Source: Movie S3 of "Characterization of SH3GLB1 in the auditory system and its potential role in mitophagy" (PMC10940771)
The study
SH3GLB1 (endophilin B1) is a protein involved in mitophagy, autophagy and apoptosis. The authors localise it in the mouse inner ear and knock down its zebrafish counterpart, sh3glb1a, by injecting antisense morpholinos into one-cell embryos, then examine the ear and lateral line, the heart and blood vessels, and the muscle.

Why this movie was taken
It belongs to a set of three heartbeat movies: control (S1), a splice-blocking morpholino, E4I4-MO (S2), and a translation-blocking morpholino, ATG-MO (this one, as labelled in the frame). It is a single-panel, bright-field view of one live zebrafish; no fluorescent marker is shown and dark patches are not a reporter signal. The text cites it with bright-field images of Tg(fli1a:EGFP)y1 embryos at 2 days post fertilization, but the age and line of this animal are not stated for the movie. No clock or scale bar is visible; frame interval and playback speed are not given, and many of the file's frames are repeats.

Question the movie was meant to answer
How does the heart beat, and what does the region around it look like, in an embryo injected with the sh3glb1a ATG morpholino?

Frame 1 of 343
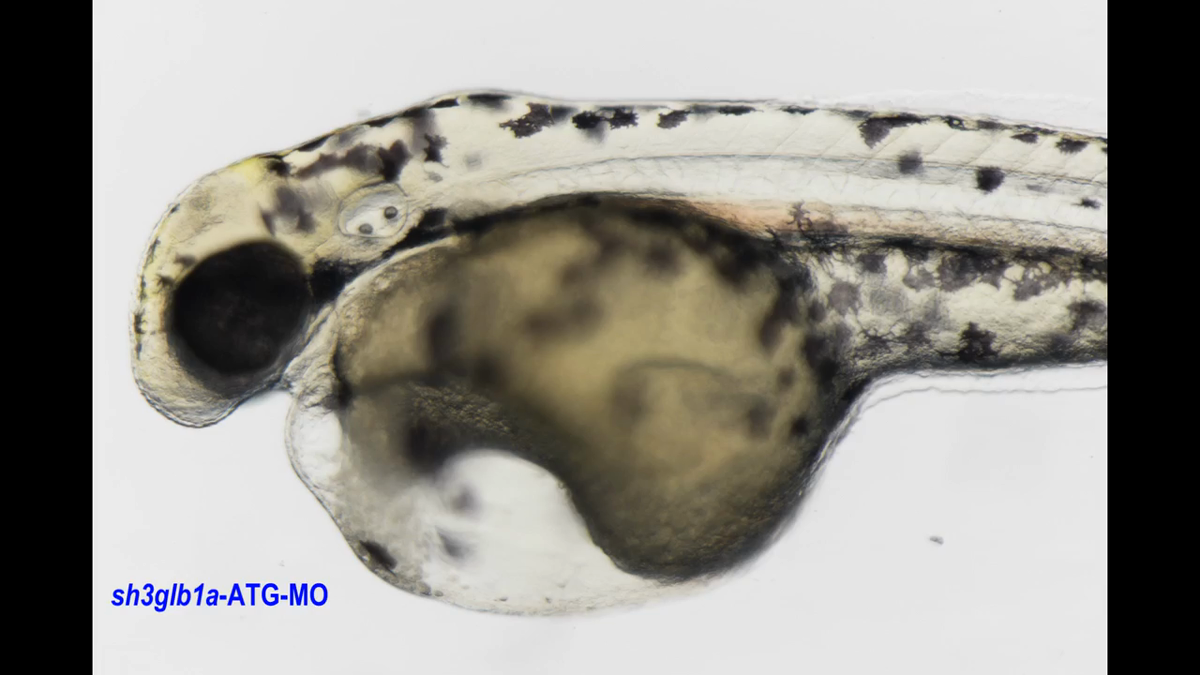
The system is the heart and circulation of a living zebrafish embryo, seen from the side. In a normal embryo at about 2 days, the tubular heart has looped into an atrium and a ventricle. It lies between head and yolk, drawing venous blood across the yolk and pumping it toward the gill arches and trunk. The ATG morpholino should block translation of sh3glb1a mRNA, so the movie asks whether the heart still beats effectively when this mitophagy-linked protein is reduced; energy-hungry heart muscle could plausibly suffer.

Body patterning is largely intact: the eye is pigmented, the ear vesicle holds two otoliths, and the trunk has a notochord, segmented muscle and melanophores (the dark patches). The embryo has, however, retained fluid. A large clear space balloons beneath the front of the yolk and directly hollows it, consistent with yolk-sac oedema, pericardial oedema or both; the boundary between the two compartments is not resolved. A smaller clear pocket lies just behind the jaw, where the study's control embryo holds its heart. The control's heart and inflow are visibly filled with reddish blood, whereas this pocket is colourless. The reddish band under the notochord is probably haemoglobin in blood within the axial trunk vessels, aorta or vein.

The heart chambers cannot be clearly separated here, and one frame cannot reveal beating. Oedema could follow weak pumping, but leaky vessels, faulty fluid balance or morpholino toxicity could also cause it.

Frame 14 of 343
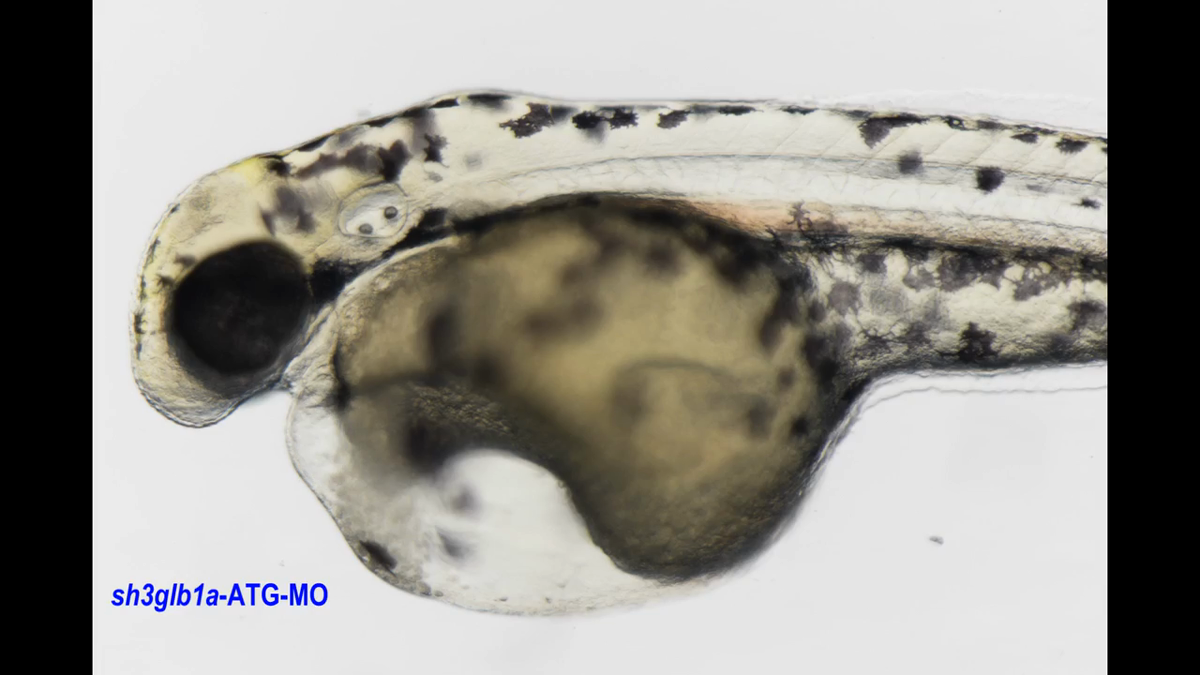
The heart is beating, and frame 14 catches a contraction. The body wall in front of the small clear pocket is drawn inward by about 1% of the eye's width, the pocket dims and loses its rounded edge on the yolk side, and the grey tissue between the pocket and the jaw shifts with it. In frames 1 to 13 all of these were at rest. Head and ear stay still, so the movement belongs to the heart region and is not a shift of the whole embryo. The inward pull probably reflects blood or fluid leaving a contracting chamber, although the chamber's own outline is not resolved.

The large fluid space keeps its volume and shape, and the yolk hollow and pigment cells beside it stay in place, so the force of this contraction is spent close to the heart. That fits oedema that built up before filming. The reddish trunk band does not change with the contraction.

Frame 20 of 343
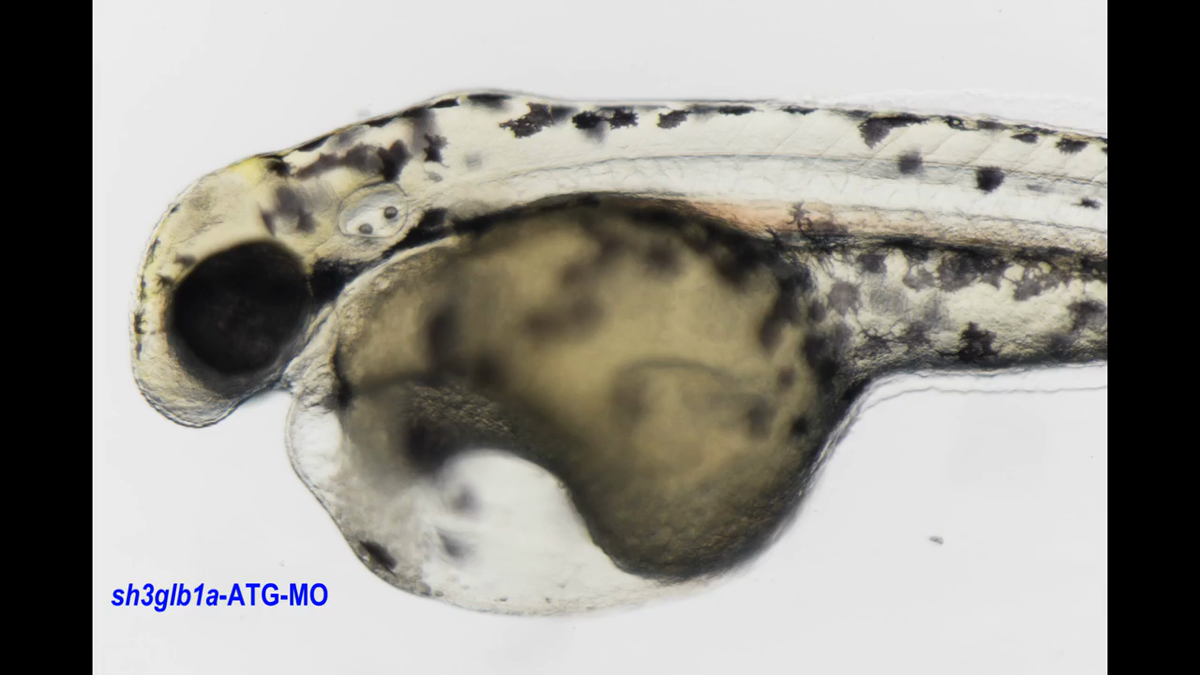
The heart relaxes. By frame 20 the wall in front of the small clear pocket has moved back out, the pocket has brightened and regained its rounded edge, and the grey tissue behind the jaw has returned to its resting place. With the contraction caught at frame 14, this completes one observed excursion and recovery. Frames 14 to 19 repeat one captured image, so the apparent pause in contraction is a recording effect, and neither the speed nor the duration of the stroke can be read from it.

The swollen sac and the hollowed yolk keep their shape through this relaxation, so little of the heart's movement reaches the retained fluid. The pocket stays colourless in both states: no visible bolus of red blood enters as it refills, unlike the blood-filled heart of the study's control embryo. Blood too dilute to colour the chamber, or a chamber hidden by neighbouring tissue, would both fit. The trunk's reddish band is unchanged.

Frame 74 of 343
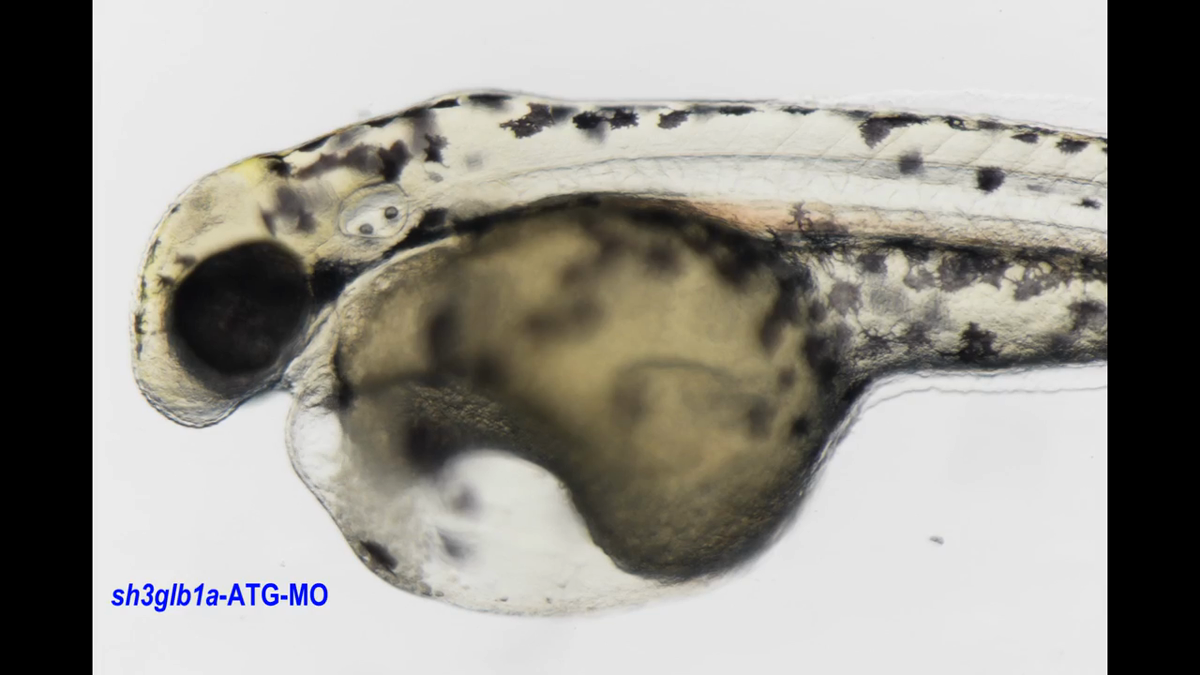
The heart keeps beating, with three contractions caught at frames 32 to 38, 45 to 50 and 63 to 69, each followed by recovery; at frame 74 the region is at rest. The strongest view is at 63 to 69, when the front wall is pulled in by a little over 1% of the eye's width and the pocket dims most. The beats look unequal because the sparse images cut each one at a different stage.

Two parts of the region move out of step. At 32 to 38 the grey tissue behind the jaw is displaced while the wall and pocket have mostly recovered; at 45 to 50 the wall is drawn in and the pocket dims while the grey tissue has barely moved. That suggests two segments contracting in sequence, as atrium and ventricle do, but the images are too few to say which goes first.

The swollen sac and yolk hollow barely respond. The trunk band shows no moving blood cells, whereas flowing blood makes the trunk vessels of the study's control embryo change in nearly every image. Blood standing in the trunk vessels is therefore likely, even though the heart beats.

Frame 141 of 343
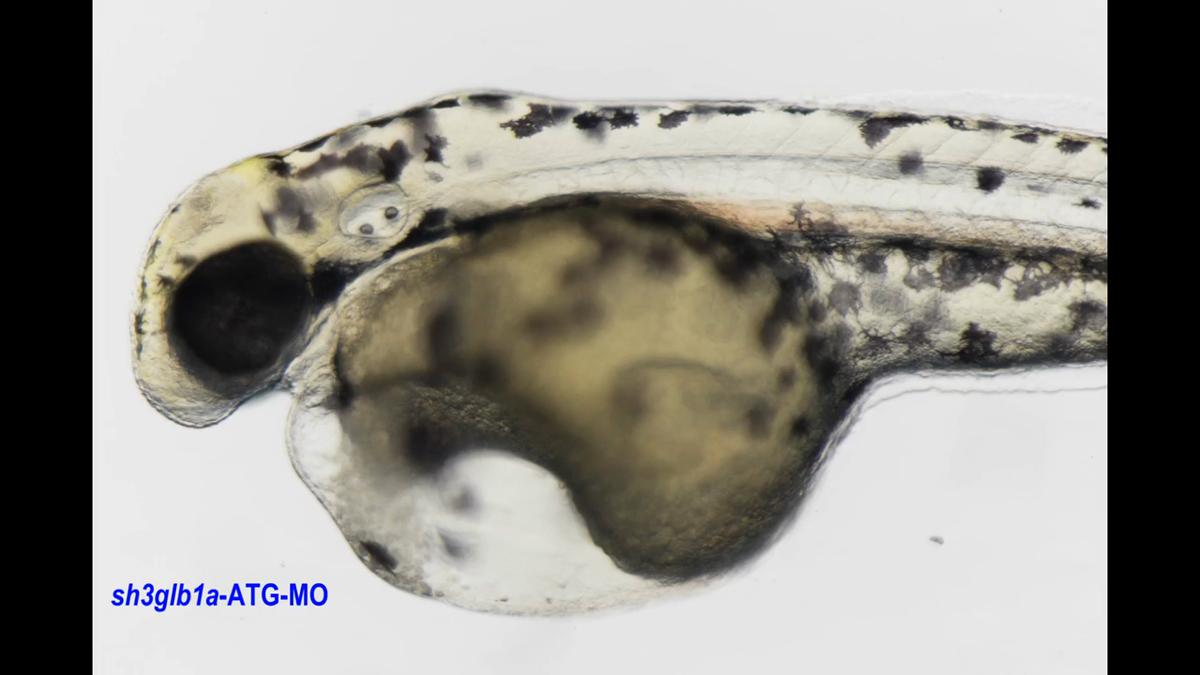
The heart continues its rhythm without weakening, with contractions caught at frames 82 to 87, 101 to 106, around 113 to 124 and at 133 to 138, before frame 141 shows it relaxed. At 82 to 87 both the front wall and the grey tissue are displaced, about as far as in the strongest earlier view. The others look smaller, and the one near 113 is caught only at its edges. All fit one evenly spaced rhythm of about 17 file frames seen at changing stages, so the pacemaker is firing regularly and no beat need have been dropped.

The swollen sac, the yolk hollow and the reddish trunk band hold steady over these four beats, and the band still shows no moving cells. A beating heart with stationary trunk blood points to poor forward flow, from a weak stroke, a displaced inflow or a block in the vessels, though this view cannot choose between them. The head and trunk look no worse, but that does not prove good circulation: zebrafish embryos can survive four to five days without active circulation (PMC7554775).

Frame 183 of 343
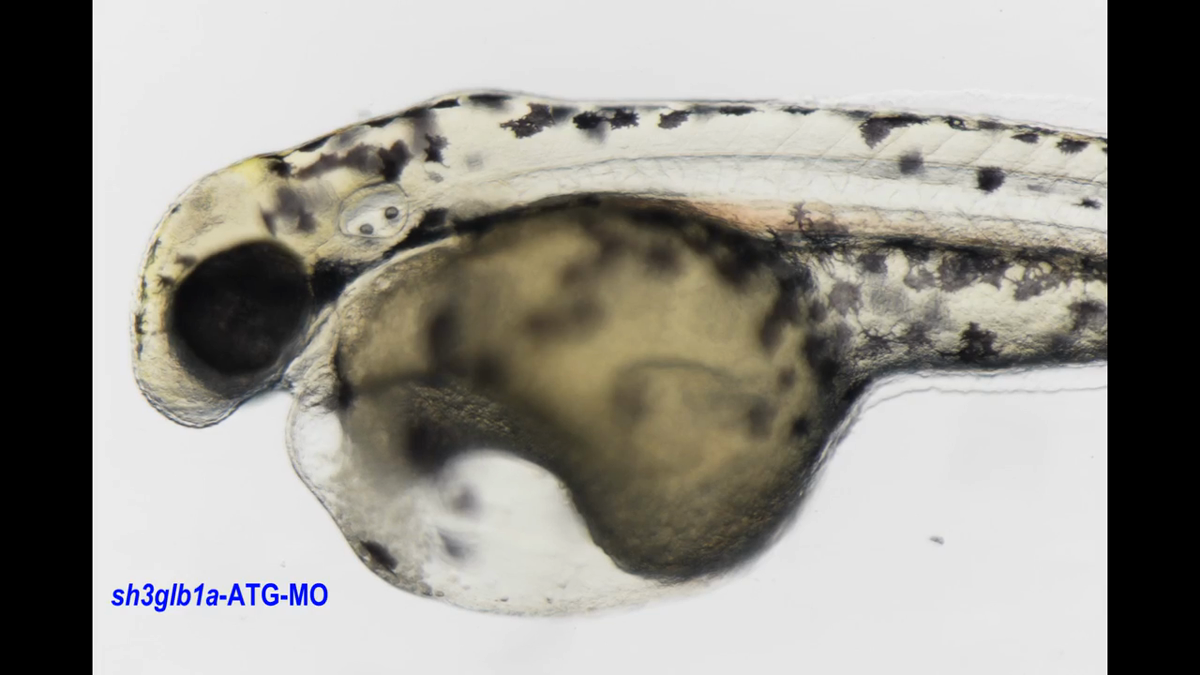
The heart beats on at the same spacing, with two contractions caught at frames 151 to 157 and 170 to 175; frame 183 is close to the resting state. In the first, the front wall is drawn in by about 1% of the eye's width and the pocket dims to one of its lowest levels; in the second, the grey tissue behind the jaw is displaced more while the wall is already partly back. This repeats the earlier offset between the two parts, which supports two segments contracting in sequence.

The swollen sac and hollowed yolk hold their shape, so the beat moves the heart's own wall but almost none of the retained fluid. That would fit a partition between the pocket around the heart and the large space beneath the yolk. The trunk band remains still. Poor mitochondrial upkeep in heart muscle could weaken contraction, but this view cannot separate that from abnormal heart development, mechanical stretch by the oedema or morpholino toxicity.

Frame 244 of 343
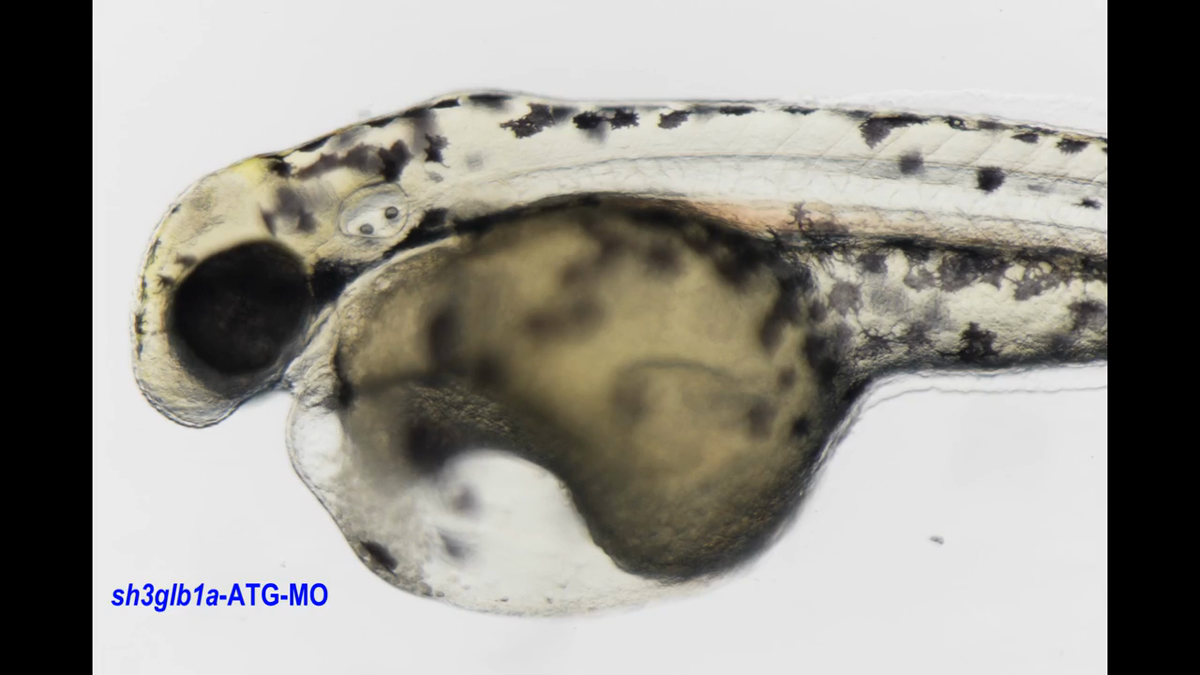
The heart shows four more beats in this stretch, at frames 189 to 194, 201 to 206, 220 to 225 and 238 to 243, and frame 244 is the first image after the last of them, with the wall back out and the pocket bright. The view at 220 to 225 catches the wall near its furthest inward position, and that at 238 to 243 the grey tissue near its greatest displacement. Both are as large as before, so contraction is not fading as we watch.

The swollen sac and hollowed yolk keep their shape. This does not show that fluid entry and removal are balanced, because oedema growing over hours would look just as steady in a short clip. The reddish trunk band shows no movement beyond that of the static muscle above it, so steady, well-filled flow like the control's is unlikely; stationary or very slow blood fits better.

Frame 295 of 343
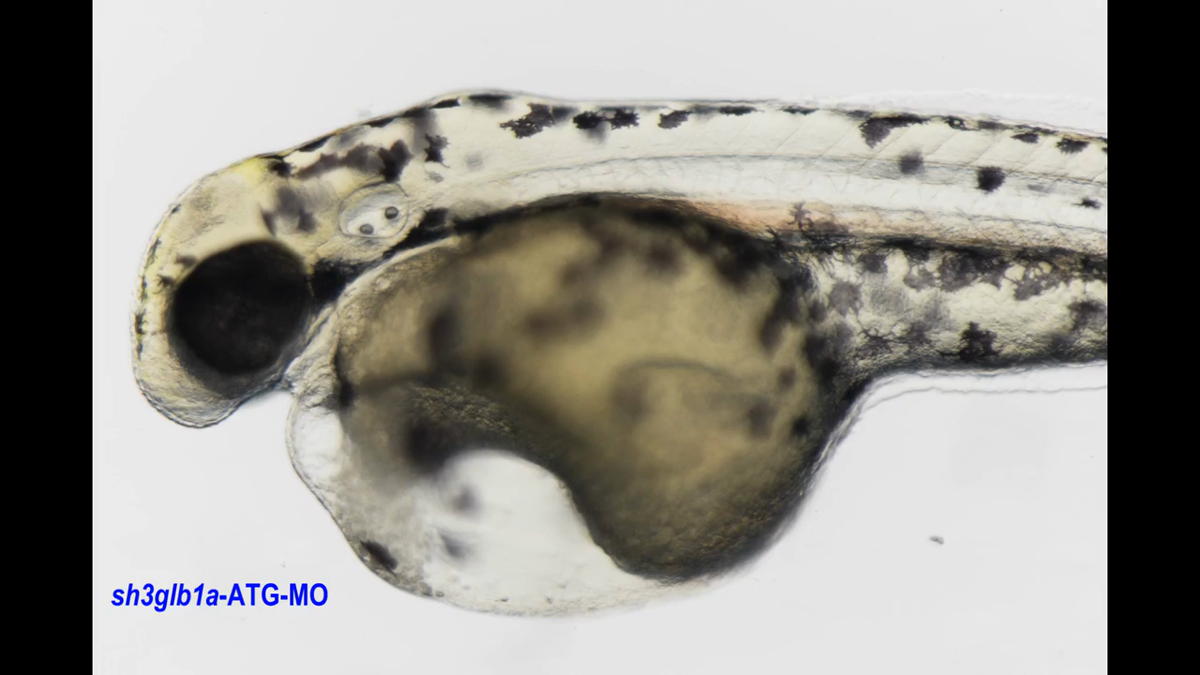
The heart keeps the same rhythm, with beats caught at frames 257 to 262, 269 to 274 and 289 to 294; frame 295 is the first relaxed image after the last. At 257 to 262 mainly the grey tissue is displaced, at 269 to 274 the wall and pocket have moved but the tissue has not, and at 289 to 294 the pocket is at its dimmest. These are different stages of one repeating cycle, not strong and weak beats.

The large space that hollows the yolk hardly moves with these beats, whereas the wall over the small pocket near the jaw follows every one. That favours the small pocket as the heart or pericardial cavity and the large space as mainly yolk-sac fluid, although their boundary is not resolved. The distinction matters because fluid around the heart could restrict its filling directly, whereas yolk-sac fluid would more likely stretch or displace the inflow tract. Either could follow poor circulation, leaky vessels or failed fluid balance.

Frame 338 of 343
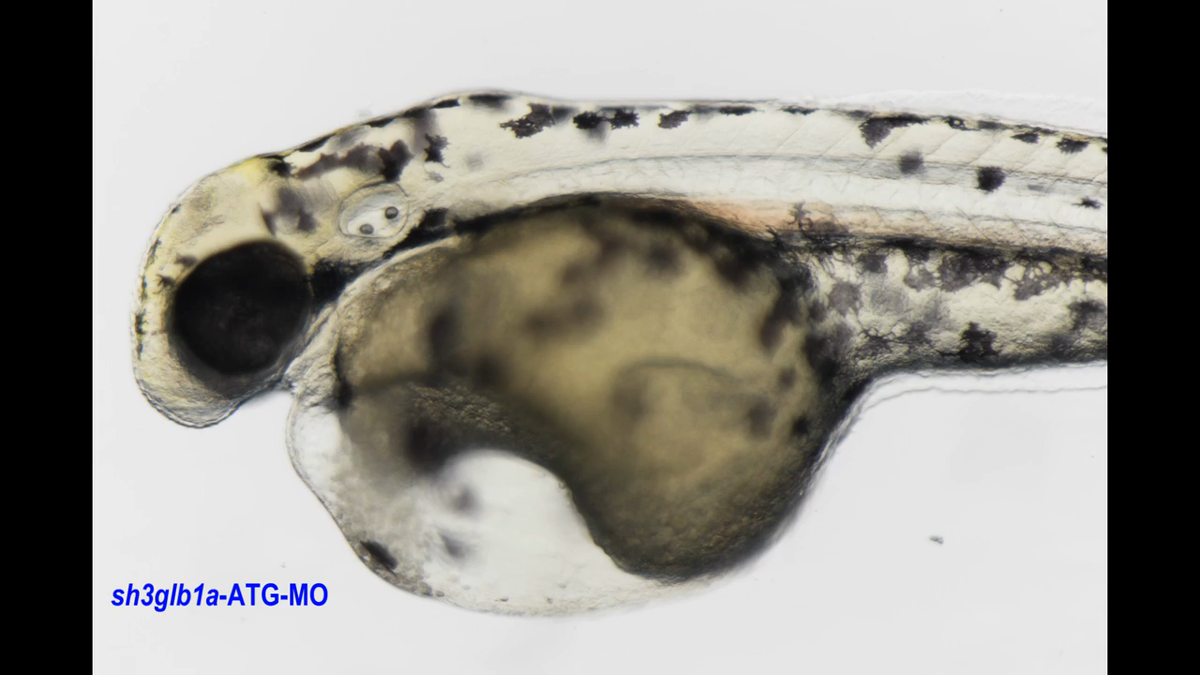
The heart is still beating regularly as the clip ends, with beats caught at frames 307 to 313 and 326 to 331 and the edge of another at frame 338, where the pocket has dimmed and the wall has begun to move or is finishing its return. The displacement at 307 to 313 matches the strongest earlier views, so the stroke has neither failed nor recovered. The swollen sac and hollowed yolk are also unchanged. Poor pumping is therefore inferred from the lack of visible blood movement, not from a stopped heart.

The reddish trunk band shows that the embryo probably made haemoglobin-bearing red cells, so blood formation is not wholly blocked. In other work, zebrafish's first red cells form in the intermediate cell mass of the trunk and enter the vessels to circulate at about 25 hours, when the heartbeat begins (PMC10415360). Because the band is still and the heart pocket colourless, much of this blood may never have been carried away, or may have pooled after flow failed.

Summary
The heart drives blood from the yolk veins to the head and trunk, and in this ATG-morphant it is clearly and regularly beating, but with a small, local stroke and no visible delivery of blood. With each beat the wall in front of the small pocket behind the jaw is drawn in by about 1% of the eye's width, the pocket dims and loses its rounded edge on the yolk side, and the grey tissue beside the jaw shifts. Contractions are caught at frames 14–19, 32–38, 45–50, 63–69, 82–87, 101–106 and so on to 326–331, with another at the end. Head and ear stay still.

From frame 1 to 338 the motion neither fades nor strengthens. The large fluid space, the hollowed yolk and the reddish trunk band hold steady, so these defects arose before filming. No blood cells move along the trunk band, whereas flow is obvious in the same region of the control embryo. Poor pumping could let fluid accumulate, but leaky vessels, faulty fluid balance or morpholino toxicity could do the same.

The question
The movie answers much of this. The heart beats rhythmically, about once per 17 file frames if each distinct image falls within the next half-beat or so; sparse sampling would also allow a faster rhythm, and with no known frame interval there is no rate in seconds. Two parts of the heart region move out of step (compare frames 32–38 with 45–50), which fits an atrium and ventricle contracting in sequence, but their order, looping and stroke volume are not resolved. The surroundings are clearly abnormal: in every frame, including 1, 141 and 338, a large fluid space hollows the yolk. The control has no such space and holds reddish blood in its heart and inflow; the E4I4-MO embryo has a similar fluid space beneath its yolk. Two morpholinos giving similar swelling is suggestive, but single animals cannot establish that losing sh3glb1a caused it; that needs group counts, an mRNA rescue or a mutant.

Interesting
First, the beat looks uneven in the kymograph but is regular. A distinct image appears only about every 6 file frames, so successive beats are cut at different stages and some look weak or absent; one fixed period explains nearly all of the movement. Confidence is high for regularity and low for chamber order. High-speed imaging with calcium reporters in atrium and ventricle would give the rate and sequence.

Second, the heart beats but the trunk blood does not visibly move, and the heart pocket is colourless. The study's ATG-MO tail movie, perhaps of another embryo, also shows no moving blood cells, while the control's tail vessels stream with them. Rhythm and delivery therefore appear uncoupled, through a weak stroke, a displaced inflow or faulty vessels. Confidence is moderate, since very slow or cell-poor flow could be missed. Tracking gata1:DsRed red cells with injected fluorescent dextran would separate absent flow from absent cells.

Third, the wall over the small pocket moves with every beat while the large space and yolk hollow hardly do. The large space may therefore be mainly yolk-sac oedema, partitioned from the pericardial cavity and perhaps displacing the inflow tract. Confidence is low to moderate, as a large volume of fluid could also damp the pulse. Optical sections with a membrane label would locate the boundary.

